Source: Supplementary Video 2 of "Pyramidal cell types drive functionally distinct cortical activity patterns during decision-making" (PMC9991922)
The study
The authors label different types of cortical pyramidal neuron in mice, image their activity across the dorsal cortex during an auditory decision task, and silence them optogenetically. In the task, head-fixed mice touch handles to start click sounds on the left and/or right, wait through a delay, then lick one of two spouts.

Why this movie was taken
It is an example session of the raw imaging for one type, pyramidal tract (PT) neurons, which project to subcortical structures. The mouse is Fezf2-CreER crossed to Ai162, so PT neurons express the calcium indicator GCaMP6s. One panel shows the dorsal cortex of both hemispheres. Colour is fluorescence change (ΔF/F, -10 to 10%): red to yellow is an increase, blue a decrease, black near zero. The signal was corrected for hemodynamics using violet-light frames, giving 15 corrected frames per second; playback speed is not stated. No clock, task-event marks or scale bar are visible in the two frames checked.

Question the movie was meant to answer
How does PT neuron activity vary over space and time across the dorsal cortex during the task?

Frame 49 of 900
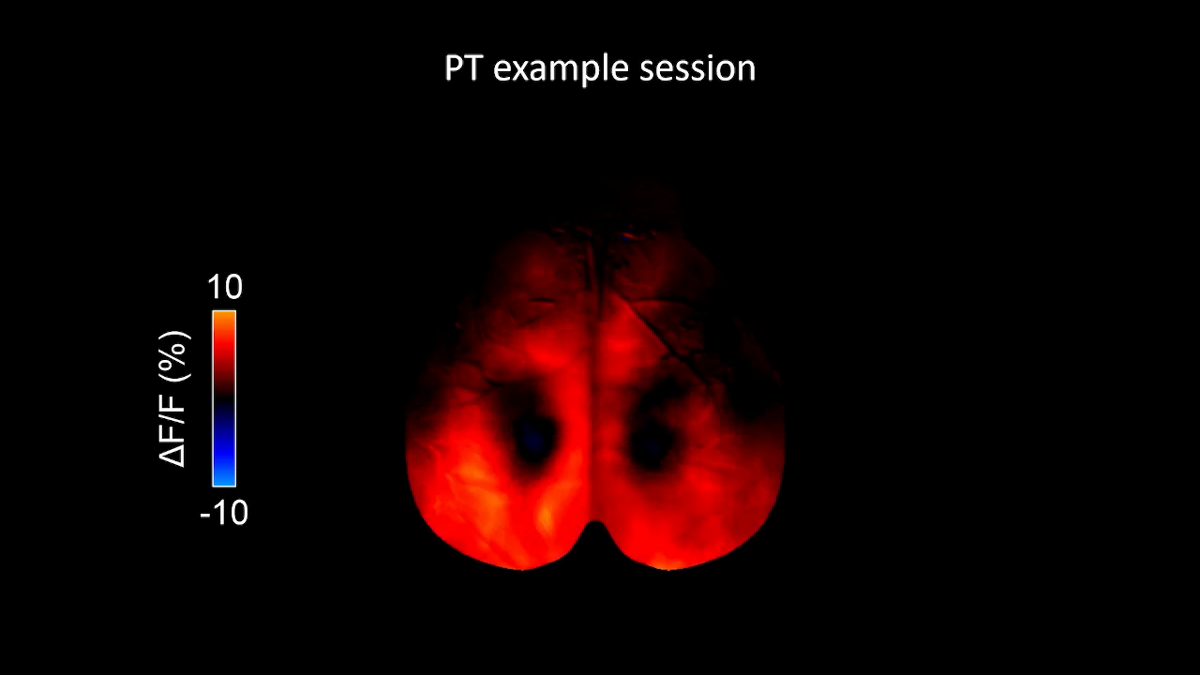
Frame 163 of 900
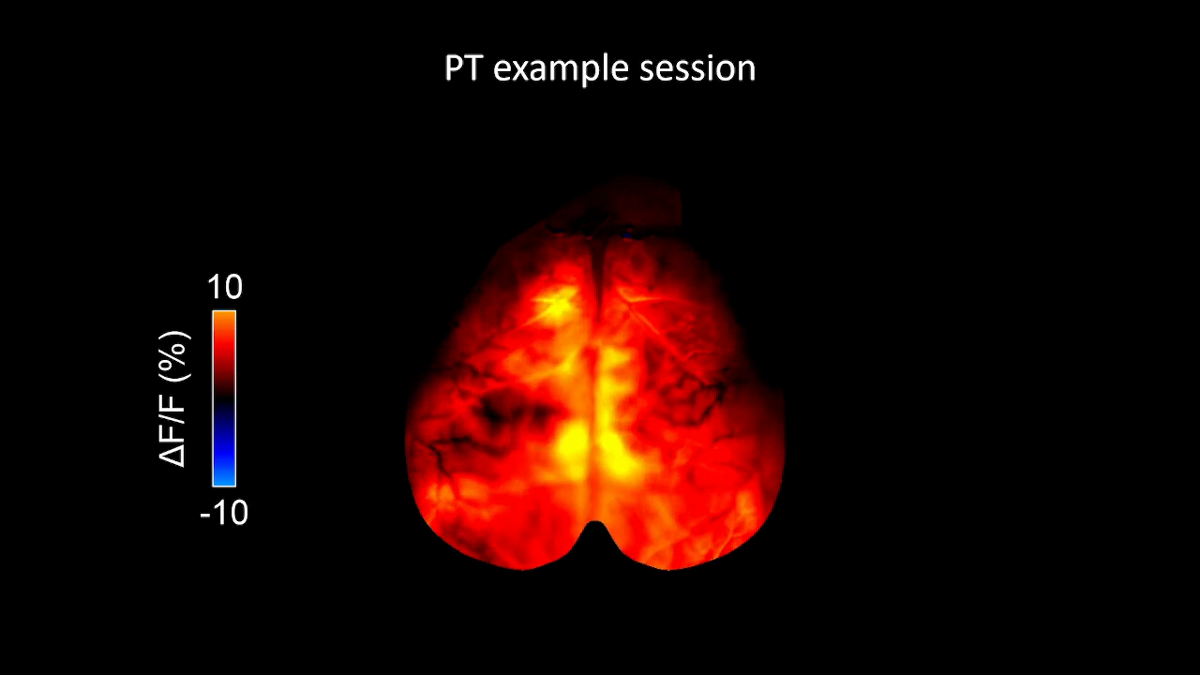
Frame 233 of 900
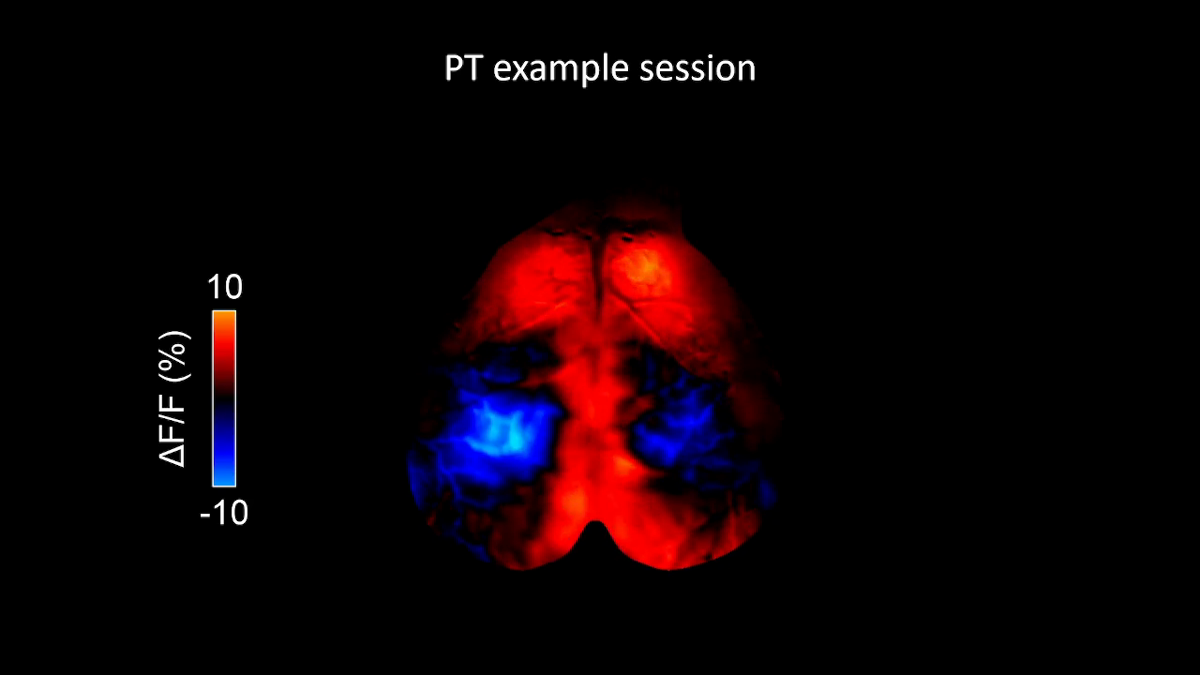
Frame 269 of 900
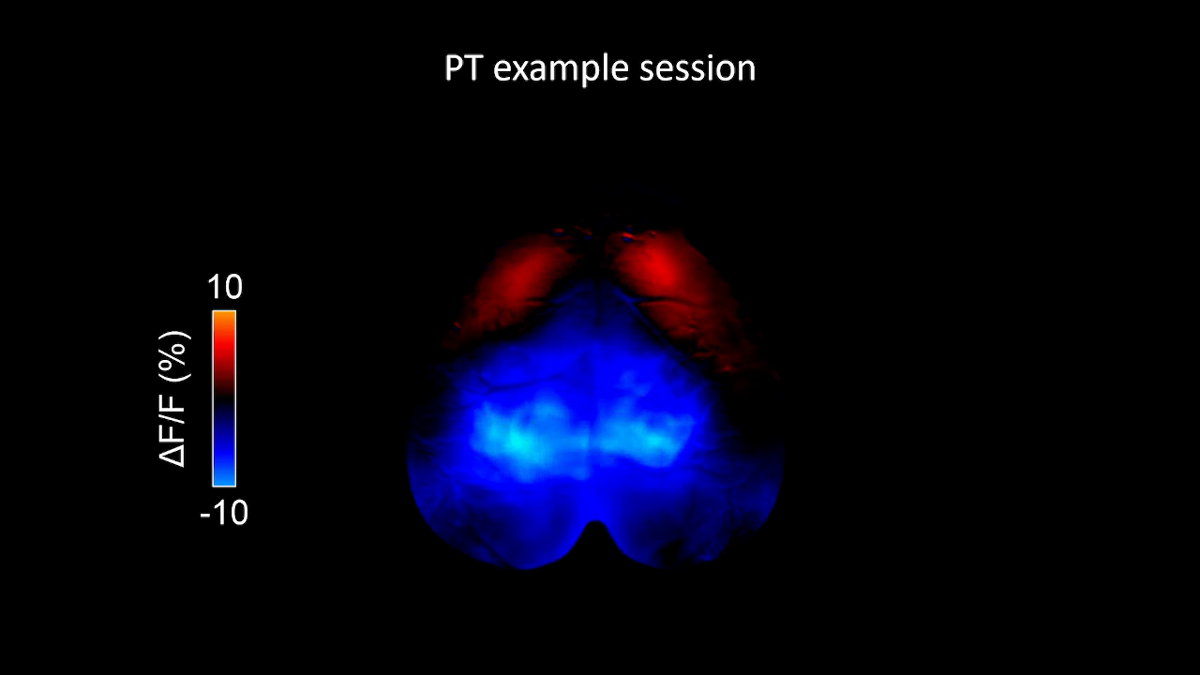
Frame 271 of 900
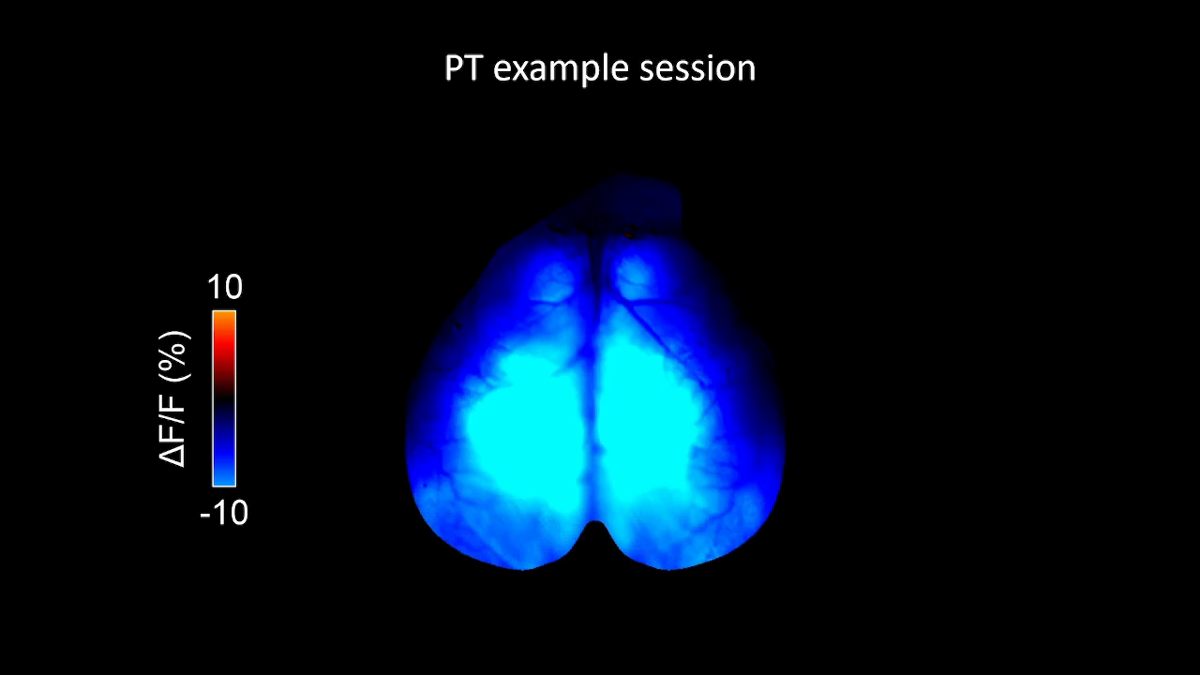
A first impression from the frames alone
A similar multi-area PT sequence runs twice at different speeds, then is absent. Seen: in the first two segments a one-sided sensorimotor response in the same hemisphere (B, frames 77 and 413) comes before a bilateral parietal burst (129 and 437). A medial parietal-retrosplenial focus follows (163-206 and 462-488), then midline plus frontal activity with parietal lows (233 and 514-523), then a frontal end state (269 and 595). The early step takes about 50 frames in one and about 25 in the other. The third segment opens with visual activity and has no parietal low after its frontal-parietal surge. Inference: PT areas may pass through an ordered set of states paced by behaviour, not fixed time. The third segment could be a different trial type, a disengaged trial, or cut before the later steps.

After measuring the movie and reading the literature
Two trials share loose order, not one sequence
Two stretches of one mouse's cortex recording both go from a strong parietal burst to frontal-only activity, but their openings do not match and the shared order is not reliably better than chance, while the third stretch ends too early to say whether its later steps are missing.

The tests this claim needs mostly came out against it or could not be run. There is 1 usable PT pair, from 1 session, and no event marks, so locking to handle, clicks, delay or lick is untestable here.

What is seen: the movie is three pieces joined at 269/271 and 595/597. In 2 of 3, a clipped bilateral parietal burst is followed by a medial parietal-retrosplenial focus, midline plus frontal activity while parietal cortex falls, then frontal activity alone. Of 5 named steps, 4 match at r>=0.5 (best 0.89), but one medial comparison is not specific (163 vs 462, rank 0.73).

The opening fails. Image-right limb cortex is stronger in both pieces, but the maps correlate at 0.18. In piece one right limb cortex leads left parietal cortex (63 vs 97), though right parietal rises earlier still (55); in piece two limb and parietal rise together (407-409). Piece two then flips side, with a left frontal-sensorimotor surge that piece one lacks.

A warping test finds an artificially stretched copy (p=0.005). The real pair gives p=0.01-0.10 from onset depending on settings, 0.96 or 0.79 for the early part and 0.07-0.10 for the late part. Whole pieces give p=0.36, with the reversed copy better. One of 9 IT and EMX pairs passed 0.05.

The third piece's 'absence' is mostly a cut. It rises near 803-809 and the movie ends about 95 frames later; the parietal low took about 100 frames in piece two and 145-190 in piece one. Only the missing one-sided limb opening can be judged: both limb areas rise at 809.

The most likely cause (inference) is task-period and movement activity. Period durations were randomised and trials re-aligned, so unequal pace is expected. Averages plot PT activity at initiation, sustained frontal activity into the delay and broad activity at response, and movements contribute about 60% to the model. Against this, the averages are symmetric and do not show the frontal-only end state. The nearest opened outside paper, PMC8285666, shows ordered activity in delayed licking, largely movement-related in the delay. A PT-specific single-trial late order would be new, but is not shown.

Figs. 3, 5, 6, Extended Data 3 and 4, and Supplementary Tables 1-3 were viewed. Fig. 4 and Extended Data 1, 5-7 also bear on this imaging but stayed unopened at the call limit. Full sessions with event and movement regressors would settle it.

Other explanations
1. The pair resemblance is no more than slow, smooth signals with few distinct maps would give. For: most p-values 0.06-0.10, whole-segment p=0.36; other-movie windows reach 0.45 with segment 1 against 0.48 for the pair; the one good EMX pair. Against: end state and parietal-low maps match specifically (rank 0.95-0.99); p=0.01-0.025 at the shortest block. About 50%; compatible with the favoured reading.

2. A conserved chain of PT states paced by behaviour. For: late landmarks; late order forward above reversed. Against: opening r=0.18, early part p=0.96, reversed whole copy better, 1 pair only. About 5%.

3. Processing or display artefact (hemodynamic subtraction, undershoot from the zero-phase 0.1 Hz filter, clipping). For: vessel-like dark lines; up to 23% of pixels clipped at 173; parietal clipped near the floor for about 90 frames from 271. Against: areal, lateralised, moving maps. About 10% for the main events, more for lows and baselines. Not tested: no violet channel in the file.

4. Third segment a disengaged or different trial. For: symmetric limb onset. Against: truncation is enough for the late steps. Cannot be judged.

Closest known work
PMC9991922 (source, opened). Same: PT mice, same task, PT parietal and frontal activity by task period, variable timing. Differs: re-aligned averages, no single-trial state order.

PMC8285666 (passages opened), the nearest other paper. Same: ordered wide-field cortical activity in a delayed lick task, sequential activation examined with slow and fast trials, and delay-period activity largely explained by movement except focal frontal activity. Differs: whisker task, fixed 1 s delay, not PT-specific.

Left as new after these: only a PT-specific late order on single trials, which rests on 1 pair and is not shown here.

PMC12136752 and PMC7179949: search listing only, not opened; related by cell type and by method.

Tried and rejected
- Order by time warping with shuffle, reversal and warped-copy controls: works on the control; the real pair is borderline from onset, at chance in the early part and over whole segments. P-values are uncorrected across several variants.
- Segment 3 vs 1 and 2, trimmed to equal length: not above shuffle, reversed higher in every case; the segment is truncated.
- Real time from periodic frame changes: no clear result, so speeds are in movie frames.
- IT and EMX pairs: 1 of 9 below 0.05.
- Could not be run: event-locked or movement-regressed test (no event marks), other PT sessions, uncorrected violet channel, remaining figures (call limit).
- Limits: colours clip near +/-13 decoded units (about 3% of samples); hand-placed regions, not atlas areas; segments assumed to be trials; onset windows were chosen by eye from the traces; image sides not confirmed as the animal's.

